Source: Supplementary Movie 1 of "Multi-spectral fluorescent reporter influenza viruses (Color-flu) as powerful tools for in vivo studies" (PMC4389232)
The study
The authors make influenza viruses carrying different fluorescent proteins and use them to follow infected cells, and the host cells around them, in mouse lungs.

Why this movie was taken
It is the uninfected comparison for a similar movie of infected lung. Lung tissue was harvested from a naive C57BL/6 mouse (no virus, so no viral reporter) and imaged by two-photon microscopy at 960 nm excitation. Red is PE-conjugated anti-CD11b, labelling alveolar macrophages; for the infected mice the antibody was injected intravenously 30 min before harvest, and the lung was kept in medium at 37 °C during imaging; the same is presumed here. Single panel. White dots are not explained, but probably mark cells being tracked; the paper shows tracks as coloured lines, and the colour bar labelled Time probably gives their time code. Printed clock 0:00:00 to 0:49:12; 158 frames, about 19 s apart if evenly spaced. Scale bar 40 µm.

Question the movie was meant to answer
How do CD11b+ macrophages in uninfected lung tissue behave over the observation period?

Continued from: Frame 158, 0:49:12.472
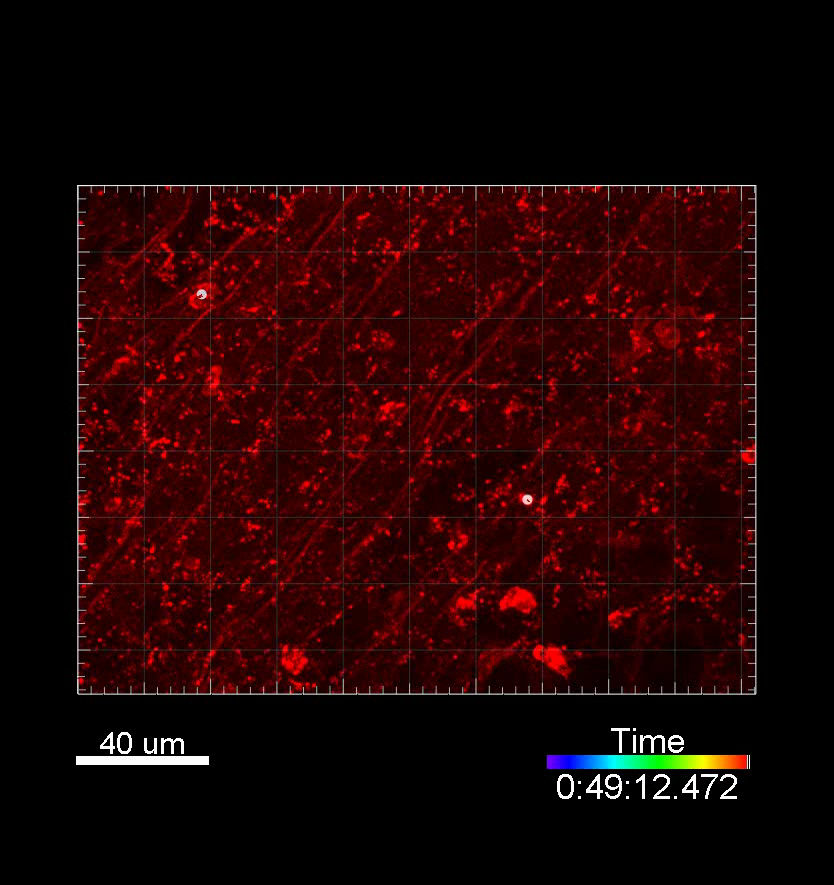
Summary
In this uninfected lung, CD11b+ cells form a mostly settled population plus a few intermittent crawlers. One cell ran at about 10-19 µm/min and left the field by 5 min. From about 7.5 min, another ran beside a strand, reversed at about 11 min, then stayed within a few micrometres. A faint third cell moved in bursts around an airspace until about 23.5 min. A tubular crawler emerged at about 13 min and covered roughly 45 µm in four minutes (peak near 18 µm/min). These shape changes fit amoeboid, actomyosin-driven crawling, perhaps along septa or capillaries. Long runs ceased from about 20 to 32 min. The tubular cell then slipped onward until only a stub showed, and another cell ran up to the earlier reverser at about 11 µm/min and stopped beside it. From about 39 min what is probably the tubular cell came back, crawled inward and stopped near 46 min.

The settled cells remodelled their outlines with little independent travel. Upper ones were carried up to about 18 µm over the movie, but nearby puncta moved similarly, so this is mainly tissue drift. Later dimming, as strands sharpened, probably reflects changing depth.

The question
The movie answers it partly. Without virus, most CD11b+ cells stay in place, while a few crawl in bouts, reverse and stop, without visible clustering. The frames at 0:00 and 49:12 show the persistent lower bright cells; those at 15:21, 25:43 and 42:37 show the crawlers. Tissue drift inflates raw tracks, markers can stray from the cell body, and cells leaving the optical section shorten tracks. CD11b alone does not establish that these are alveolar macrophages. In other work, patrolling monocytes crawl in healthy lung capillaries at about 10 µm/min (PMC8485030) and are reached by intravenous antibody that barely stains alveolar or interstitial macrophages (PMC6722135), so the fast cells could well be monocytes; neutrophils remain possible. With one excised lung and few runners, the movie cannot give a population speed, and only comparison with infected lung can show whether virus changes this behaviour.

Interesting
1. The tubular cell paused for over ten minutes, moved on slightly, then reversed along the same path. Confinement could favour repolarising end to end. Reversal is fairly sure: a stub stayed in view throughout, though most of the cell was hidden at the switch. Test with a wider field, labelled vessels, Ly6G, CX3CR1 and Siglec-F to identify the cells, and ROCK or Arp2/3 inhibitors.

2. Long, roughly parallel strands appear between 15 and 49 min. Unlike the curved septa, their straightness suggests pleural fibres, with the plane drifting toward the lung surface. The visceral pleura is rich in elastin as well as collagen in swine and cattle (PMC9006517), and elastin autofluorescence is the likelier source here, since collagen's second harmonic of 960 nm light would fall at 480 nm, far from PE emission. Moderately sure. Test with second-harmonic imaging, elastin labelling and repeated z-stacks.

3. Puncta form clusters of about cell size that mostly stay put. They could be autofluorescent granules in CD11b-low alveolar macrophages, lamellar bodies in type II cells, or internalised antibody. Mouse alveolar macrophages can be strongly autofluorescent (PMC5964136), and granular cells in the infected movie give signal in both channels, though the viral reporter confounds that comparison. Low confidence. Test with unstained and isotype-control lungs, spectral imaging, Siglec-F and pro-SP-C.

